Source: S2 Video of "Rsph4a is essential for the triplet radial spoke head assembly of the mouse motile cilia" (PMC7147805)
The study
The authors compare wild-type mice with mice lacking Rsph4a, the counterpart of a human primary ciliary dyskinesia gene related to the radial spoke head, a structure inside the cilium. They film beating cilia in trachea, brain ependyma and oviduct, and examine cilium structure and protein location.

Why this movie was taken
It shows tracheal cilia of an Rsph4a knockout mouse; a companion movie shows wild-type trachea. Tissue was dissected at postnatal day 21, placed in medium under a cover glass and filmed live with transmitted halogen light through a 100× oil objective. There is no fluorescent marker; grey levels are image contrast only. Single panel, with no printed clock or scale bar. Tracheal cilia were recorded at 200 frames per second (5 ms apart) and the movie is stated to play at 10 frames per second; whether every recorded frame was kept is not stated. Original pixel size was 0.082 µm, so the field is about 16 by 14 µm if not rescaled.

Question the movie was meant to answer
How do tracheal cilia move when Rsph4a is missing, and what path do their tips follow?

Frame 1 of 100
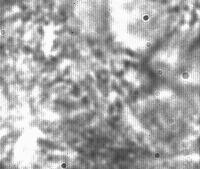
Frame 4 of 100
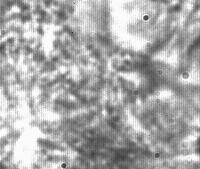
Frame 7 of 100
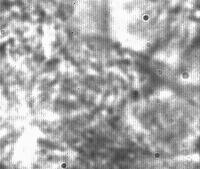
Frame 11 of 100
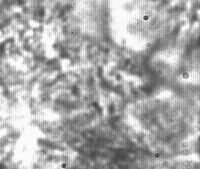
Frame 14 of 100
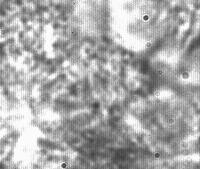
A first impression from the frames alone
Whole patch turns in one sense, clockwise as viewed. Seen, as recorded in the notes: local motion turns clockwise in successive cycles in mid-tuft, and averaged cycles give a nearly closed loop. Established: nodal cilia, which rotate, turn clockwise seen from the tip. Inference: without the spoke head, tracheal cilia may expose an intrinsic handedness of the axoneme that the spoke-central pair contact normally suppresses. The handedness is less clear at the tuft edges. Rotation itself is already known in related spoke-head defects, so the question worth pursuing is how uniform the handedness is.

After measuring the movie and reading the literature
Cilia in the mutant airway circle clockwise
In the middle of one tuft, airway cilia of a mouse lacking Rsph4a move in small clockwise loops in all eight cycles filmed, but the authors already report and draw this, and one of their oviduct movies turns the other way.

What could not be tested comes first. One movie cannot show cause, single cilia are not resolved, there is no second knockout trachea movie, and the Methods do not say whether the image is mirrored or the cilia are seen from tip or base. The proposed mechanism, an axoneme handedness normally suppressed by the spoke head, is therefore untested.

What is seen is solid but local. Airway cilia normally sweep back and forth. In the core of this knockout tuft, local velocity turns clockwise on screen in 8 of 8 cycles, making +8.04 turns with 98% of steps clockwise. Of 22 rhythmic tiles, 21 are clockwise and none anticlockwise, though tiles are not independent cells. Chance phase relations rarely give this (p 0.0006). Block matching agrees, and simulated planar beating with travelling waves never reaches it. Neighbours circle nearly in phase; the patch does not spin as a disc.

Against the 'whole patch' title, no region outside mid-tuft passes. The right edge is borderline (6 of 8 cycles, p 0.053), the left is 4 of 8, and the top right leans the other way without significance; a bare area reaches +0.37. The claim is therefore limited to mid-tuft.

Wild-type trachea is nearly linear (axis ratio 0.01) and both wild-type movies opened lack a net sense, although S1 has its power at lower frequency. Knockout ependyma leans clockwise without significance. The best oviduct patch in S6 is anticlockwise in 5 of 5 cycles (p 0.04-0.06), but 21 of 50 tiles there show neither sense. This speaks against a single handedness shared by every spoke-headless axoneme, unless the views differ in orientation. Tissue-specific handedness and locking between neighbours remain open.

The paper already contains the finding. Its text and caption say clockwise rotation, Fig 1B draws the loop on this field, and the authors present it as reproducing their 2015 work. They also report anticlockwise rotation in 27% of 52 oviduct cells. Rotational beating after radial spoke defects is known in patients and in other mouse mutants, without a stated sense in the passages I read.

What is left is a number for uniformity inside one tuft. The telling experiment is to score isolated cilia from the tip, with mirror state recorded, in trachea and oviduct of the same animals. A consistent opposite sense would rule out one shared handedness; a match would make S6 an orientation effect.

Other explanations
1) Optical-flow or aliasing artefact: about 2%. For: speeds are probably under-read. Against: synthetic controls keep the sign and block matching agrees.
2) Planar beating plus travelling waves: about 3%. For: single cilia are unresolved, and such waves do give spurious C up to 0.44. Against: they never reach the observed 0.93 or axis ratio 0.68. Only 24 settings were tried.
3) Mirrored image or view from the base: does not change uniformity within the tuft but could change the biological name of the sense. Not testable; Methods silent. About 15% that it explains the opposite oviduct sense. A fixed mirror would flip both tissues, as both used the same 100x objective.
4) Neighbours locked by flow or contact into one sense: about 25%. For: nearly common phase. Not testable without isolated cilia.

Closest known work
Nearest, opened: PMC7147805 (source). Same movie, same clockwise statement, same drawn loop. Left as new: only the number for uniformity and common phase inside one tuft. 
Shinohara et al. 2015, Dev Cell (its reference 29; NOT opened, known through): earlier report in the same knockout. 
PMC7817014 (passages opened): cites rotational tracheal cilia without RSPH4A; no sense in the passages. 
PMC7382491 (passages): Rsph9-/- mouse ependyma, disorderly rotation, no sense. 
PMC12541429 (passages): Efcab10-/- and Ak8-/- ependymal cells rotate, no sense. 
PMC4049301 and PMC11011699 (passages): circular beating in RSPH1 and RSPH4A patients, likened to 9+0 node cilia, no sense.

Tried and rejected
Disc-like spin of the patch: only about 13 degrees in 100 frames. Drift and duplicate frames: none. Reversal over time in mid-tuft: none in four quarters. Planar beating with waves: simulated, does not reproduce the core. Clockwise rotation across the whole field: not shown outside mid-tuft. Uniform anticlockwise S6: rejected, 28 of 50 tiles anticlockwise, 1 clockwise, 21 neither, and its upper region has no sense (C -0.09, p 0.76). S4 as a clockwise repeat: withdrawn, not significant. S7 has 13 anticlockwise and 6 clockwise of 53 tiles. S1 is a weak frequency match: its power lies in bins 1-4, where tiles split 8 clockwise and 10 anticlockwise of 68, with only 2 rhythmic tiles at bins 6-12. Flow-derived radius (0.29 um) is not trusted against the drawn loop.

